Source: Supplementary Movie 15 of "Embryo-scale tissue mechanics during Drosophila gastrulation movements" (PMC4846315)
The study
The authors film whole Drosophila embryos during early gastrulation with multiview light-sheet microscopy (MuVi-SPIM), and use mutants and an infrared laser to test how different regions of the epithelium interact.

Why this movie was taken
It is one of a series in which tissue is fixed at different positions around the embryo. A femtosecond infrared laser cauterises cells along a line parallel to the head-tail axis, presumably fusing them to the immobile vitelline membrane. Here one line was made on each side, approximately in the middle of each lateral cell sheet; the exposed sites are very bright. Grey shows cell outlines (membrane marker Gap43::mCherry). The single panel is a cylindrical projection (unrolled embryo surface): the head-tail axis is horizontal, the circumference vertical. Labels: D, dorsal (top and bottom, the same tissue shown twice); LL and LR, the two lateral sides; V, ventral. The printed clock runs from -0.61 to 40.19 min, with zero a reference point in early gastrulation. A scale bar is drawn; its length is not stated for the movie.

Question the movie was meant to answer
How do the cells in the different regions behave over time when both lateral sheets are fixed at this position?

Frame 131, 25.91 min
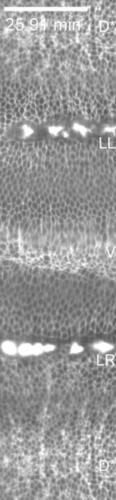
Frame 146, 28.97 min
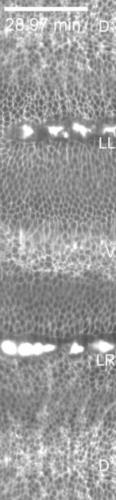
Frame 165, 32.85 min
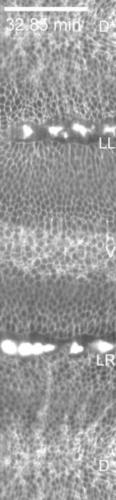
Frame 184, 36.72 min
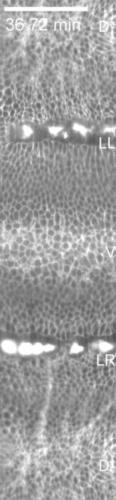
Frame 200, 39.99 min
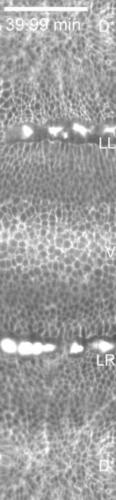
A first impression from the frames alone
Circumferential stretch at the LL anchor persists and becomes clearest after the mesoderm has relaxed. Seen: cells just ventral to LL are drawn out around the circumference from about frame 131 and remain so at frame 201, although the mesoderm widens in the same period. Inference: mesoderm pull alone does not explain late elongation. Germband convergence against a fixed edge is a good candidate: the ectoderm tries to narrow around the circumference, cannot bring the anchor along, and pulls both on the anchor and on the mesoderm. The same tension could help to reopen the mesoderm. That would make the anchored ectoderm switch from a stretched passive load to an active antagonist.

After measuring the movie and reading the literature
Cells beside one anchor stretch as tissue narrows
In one fly embryo fixed along both sides, the side tissue later narrowed around the body and lengthened head to tail while the squeezed belly tissue widened, and roughly the first row of cells beside the left fixed line became longer; what pulls on that row was not tested.

What is missing comes first. Nothing here measures tension or myosin, no burned embryo lacked intercalation, and neighbour exchanges could not be counted. By segmented cell shape the late stretch occurs at one of four attached margins that face converging ectoderm. The claim is therefore confined to the left margin of one embryo.

There the observation holds. Edge cells lengthen circumferentially from 7.3 to 10.8 px between frames 115 and 197, with little head-tail change, under all three segmentation settings. A segmentation-free measure rises from 0.07 at frame 35 to 0.47 at 105 and about 1.0 by 165: it begins earlier than the reader thought, but more than half follows the mesoderm's narrowest point. Methods recovered known cases. The effect is about one row deep; the next strip's cells do not lengthen and its tissue shortens to 0.83. Tissue stretch of the edge strip itself varies from 1.02 to 1.17 by strip and time, less than the cells' lengthening, which leaves room for segmentation error or cells emerging from beneath the scar.

The surrounding tissue is more robust. Three of three ectoderm sheets measured, in two embryos, narrow late around the circumference while lengthening head to tail. In six of six strips cells shorten less than their tissue, which suggests rearrangement, as in germband extension. Meanwhile the mesoderm widens from 37 to 62 px. The left sheet ends below its starting width, so elastic recoil alone is insufficient there; on the right this depends on the points chosen.

In the dorsal-burn embryo tissue beside the burn stretches 1.32 while distant tissue narrows to 0.77-0.80, as convergence against a held edge predicts. Yet its cell ratios beside the burn stay low, and dorsal cells stretch in unburned embryos too. In Movie 14 the attached right burn has no stretched ectoderm, whereas cells elongate towards the detached left burn. A scar can thus draw cells out without being fixed; this is the strongest rival.

Fig. 5b plots this embryo to about 34 min, but passages read discuss only failed internalisation. Ectoderm opposing the mesoderm is known: raised ectodermal contractility unfolds the furrow. What remains new is the coincidence of convergence, mesoderm widening and a lengthening left edge row. Convergence as the cause of that row's stretch: about 45%. Ectoderm also pulling the mesoderm open: about 30%, untested. Late cuts beside the burn, and burns without polarised intercalation, would decide.

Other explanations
1. Retained early shape as sole cause (about 5%): LL edge cells were near isotropic at f115 (0.01-0.07); but fabric was already 0.45. 
2. Elastic recoil as the mesoderm relaxes (about 25% as main cause of ectoderm narrowing): narrowing and mesoderm widening start together, and flanking cells recoil when myosin is inhibited early (PMC8896829). Against: LL ends below its starting width (75 px at f1 to 69.3 at f199; 70.1 to 63.5 from f21), AP lengthening about 1.3. For: LR overshoot depends on the points chosen (45.3 to 38.7; but 40 to 39.6 from f1). Recoil alone would not lengthen the LL edge row. 
3. Scar or wound-margin response (about 35% as main cause of the LL row's shape): the row abuts a dark scar with a late bright rim; LL effect is about one row deep; cells also elongate towards the DETACHED left burn in Movie 14 (0.15-0.37 near, -0.10 to 0.23 far, f174-231). Against: LL margin does not advance; strain gradient in the dorsal-burn embryo spans tens of pixels. 
4. Mesoderm expands by itself, with large rounded ventral cells late (possibly mitotic, inference), and pushes ectoderm (about 30% as main driver of reopening): not excluded; would not by itself lengthen the edge row. 
5. Tracking, projection or segmentation effect (about 15%): edge strip area gain 1.53 and cell length outpacing tissue stretch suggest cells entering from under the scar or merged segments. 
Wild-type dorsal cells also stretch (Supplementary Fig. 12), so the dorsal-burn repeat is not a clean anchor test.

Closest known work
Opened, keyword passages only, none read in full. 
Nearest: PMC5693868: in Brd mutants or with active Rho in ectoderm, stronger ectodermal contractility makes the furrow unfold. Same: ectoderm opposing mesoderm. Differs: genetic, no anchor, no edge-row stretch in passages read. 
PMC11081494: mesoderm stretches wild-type ectoderm circumferentially; cells shorten from about 7-9 min of germband extension; mesoderm pull discussed as a brake on convergence. Differs: no fixed edge. 
PMC8896829: early myosin inhibition gives relaxation and elastic recoil. 
PMC9081377: lateral cauterisation without anchoring. 
PMC4846315: source. PMC4636290: search result only. 
Left as new: the measured coincidence, in one laterally anchored embryo, of ectoderm convergence-extension, mesoderm widening and lengthening of the LL edge row.

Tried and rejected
Fixed-band cell table mixed burn with cells and gave no clean trend (LL edge 0.29 at f135, 0.03 at f155, 0.36 at f199); material strips used instead. Movie 14 as a repeat: rejected, attached side shows none. Fabric anisotropy as an anchor-specific measure: rejected, it rises far from the anchor too. A general anchor effect: not supported by cell shape (1 of 4 margins). Neighbour exchange not counted.

